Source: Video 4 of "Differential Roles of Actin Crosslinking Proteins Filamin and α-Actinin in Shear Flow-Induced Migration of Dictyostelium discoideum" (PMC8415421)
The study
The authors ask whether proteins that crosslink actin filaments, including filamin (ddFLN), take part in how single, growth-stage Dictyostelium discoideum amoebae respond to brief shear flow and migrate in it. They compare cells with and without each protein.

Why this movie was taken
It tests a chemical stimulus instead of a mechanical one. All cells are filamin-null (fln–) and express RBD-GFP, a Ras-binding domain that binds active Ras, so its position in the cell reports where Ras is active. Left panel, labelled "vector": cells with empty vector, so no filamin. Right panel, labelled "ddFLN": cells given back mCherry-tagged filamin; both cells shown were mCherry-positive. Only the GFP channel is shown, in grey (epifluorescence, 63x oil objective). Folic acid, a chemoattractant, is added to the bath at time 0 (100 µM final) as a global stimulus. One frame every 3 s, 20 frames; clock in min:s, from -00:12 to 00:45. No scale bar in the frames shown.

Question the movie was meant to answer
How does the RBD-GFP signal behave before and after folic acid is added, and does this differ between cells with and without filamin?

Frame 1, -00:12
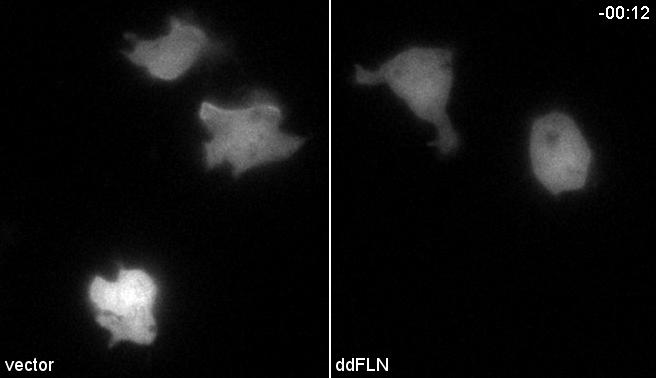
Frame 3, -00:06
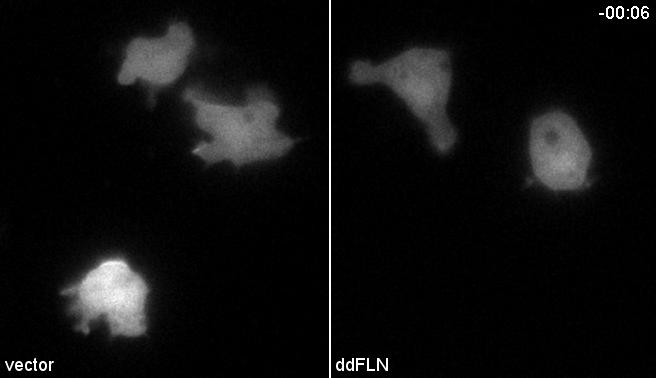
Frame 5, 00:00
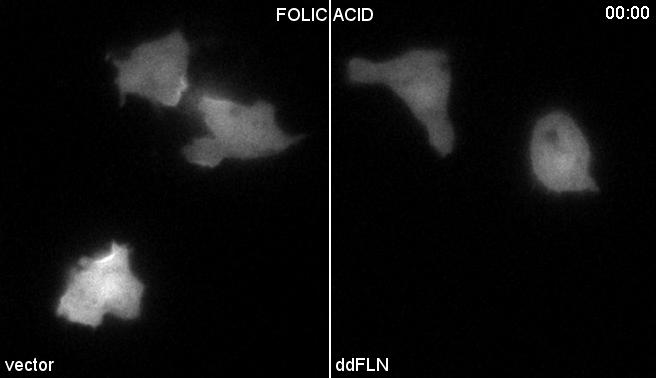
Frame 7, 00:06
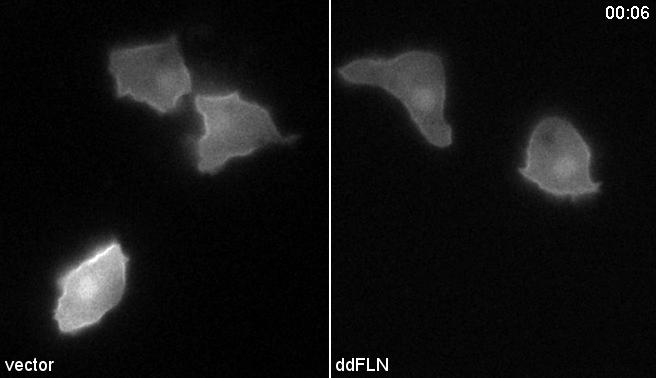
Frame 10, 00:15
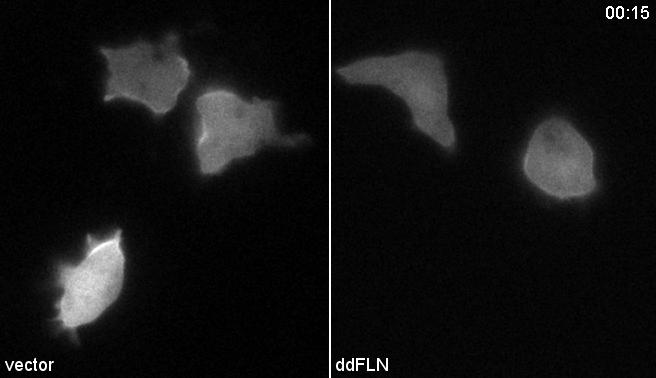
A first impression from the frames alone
Local, short-lived Ras patches appear only in filamin-null cells, before folate and again after adaptation. Frames: null cells show edge foci, crescents and notch arcs from -12 to 0 s and from about 24 to 45 s, while neither rescued cell shows a clear patch in either period. Because this precedes folate, it is not a stimulus effect. Inference: filamin crosslinking may raise the threshold for spontaneous Ras-PI3K-actin excitation, for instance by stiffening the cortex or limiting ruffles, so loss of filamin could raise local excitability while the global response stays intact. Cell state, substrate spreading, reporter level or chance could also explain it.

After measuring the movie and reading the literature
Ras edge patches in unrescued cells, unproven cause
In this one clip, lasting Ras patches at the cell edge after folic acid appear in two of three amoebae lacking filamin and in neither of two given filamin back, but the filamin-lacking cells also crawl more, so the cause cannot be told.

The deciding tests could not be run: no movie gives Ras-reporter patch counts in many unstimulated cells, motion-matched cells or a membrane marker. The one other usable movie went against the claim, weakly: 0 of 1 null cell in Video 2 shows patches.

Growth-stage Dictyostelium cells form local patches of active Ras where they ruffle, drink or protrude. The first reader saw them only in filamin-null cells, before folate and after adaptation.

What is seen is narrower. From 24 to 45 s, patches occur in every frame in 2 of 3 null cells and in no frame in 2 of 2 rescued cells at the working threshold; the third null cell has 2 of 8 frames with very small ones. The detector finds the folate rim at 6-9 s in both rescued cells, so their late blanks count. Before folate the contrast is weak: 1, 3 and 1 of 5 frames in nulls, 1 and 0 in rescued, and at a looser threshold one rescued cell has 4 of 5. Two conspicuous arcs last 18-24 s and begin during the response (frames 9-15 and 9-17), so 'short-lived' and 'after adaptation' fail for them. Some later patches are new.

Motion and genotype are confounded in all five cells: before folate the nulls moved 15-29 pixels in 12 s, rescued 2-5. Late, the two furthest-moving cells are the two with patches. Yet before folate the fastest null has the least patch area of the nulls, and the late edge-change gap is small. My preferred reading, about 0.55 and untested, is ordinary Ras activity in lively cells plus unfinished folate response. In the paper's populations speed is not significantly different, though the means lean toward nulls.

A filamin effect stays possible, about 0.3. The authors report less late cortical Ras with filamin after shear flow and propose negative feedback or tension. So the general idea is in the source paper. But in its folate plot, Fig 3B, 28 and 29 cells show no late excess in nulls and a slight reverse tendency. That measure is cytosol loss normalised to time 0; it would miss small patches and cancel a constant basal difference. Hence the basal claim is untested, not refuted.

Nearest opened papers besides the source describe Ras patches or Ras excitability without testing filamin in the passages read; the most relevant recent one could not be opened. What remains new is only a possibility seen in two cells of one clip. I claim nothing about filamin-null cells as a group.

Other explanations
(a) Filamin, or its rescue expression, lowers local Ras activity (tension or stronger negative feedback): about 0.3. For: 2 of 3 nulls vs 0 of 2 rescued late; after shear flow late cortical RBD is lower with ddFLN in fln- and wild type; authors offer both mechanisms. Against: pooled folate data lean the other way, vector about 1.00-1.06 vs ddFLN about 1.04-1.09 at 30-45 s, N = 28 and 29 (read from Fig 3B); 1 of 3 nulls lacks late patches; Video 2's null has none. deltaABD rescue rises above vector at 45 s, which shows only that this truncated protein does not lower late Ras. Fig 3B uses cytosol loss normalised to time 0, so it misses small patches and cancels a constant basal difference. (b) Folded or thick membrane in epifluorescence: about 0.10. For: no membrane marker; some ridges lie in folds. Against: crisp arcs on smooth edges continue from the response. (c) Reporter level, focus, clipping, chance contact (the top cell's frame-5 patch faces its neighbour): about 0.05. Interior brightness of the two patch-rich nulls (about 75-103) overlaps the rescued cells (about 67-107), and rescued rims are detectable.

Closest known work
Nearest opened: PMC8415421 (source). Same: lower late cortical Ras with filamin, tension idea. Differs: shear flow, whole-cell cytosol averages. Left as new: only an uncounted possibility of local patches in fln- cells under folate or no stimulus. PMC5154761 (opened): active Ras/PIP3 patches at macropinocytic cups in vegetative Ax2, not dependent on F-actin ruffles; no filamin in passages read. PMC6432713 (opened): spontaneous local Ras excitation in latrunculin/caffeine cells; no filamin in passages read. PMC12539730 (opened): model; cites findings that myosin assembly inhibits Ras/PI3K; no filamin hit. PMC2978108 (opened): filamin with Rac1a/GAPA; no Ras patches in passages read. PMC12344061 (Kuhn 2025): not available, so its coverage of filamin is unknown. PMC4021067, PMC9745196: seen in search only.

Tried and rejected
Rim/interior kymograph: too blunt, missed visible arcs in the middle null cell; its near-zero pre-folate result is reported above as counter-evidence. Strict ridge detector: missed some visible patches in frames 12-18. Thresholds were not chosen blind to genotype. Video 3 tracking segmented only 6-10 of roughly 40-50 cells per panel: first pass 1.53 vs 0.87 px per 10 s and edge change 0.25 vs 0.11, second pass 1.36 vs 1.27 px and 0.23 vs 0.22 (null vs rescued). Unstable, so not used; Table 1 preferred.

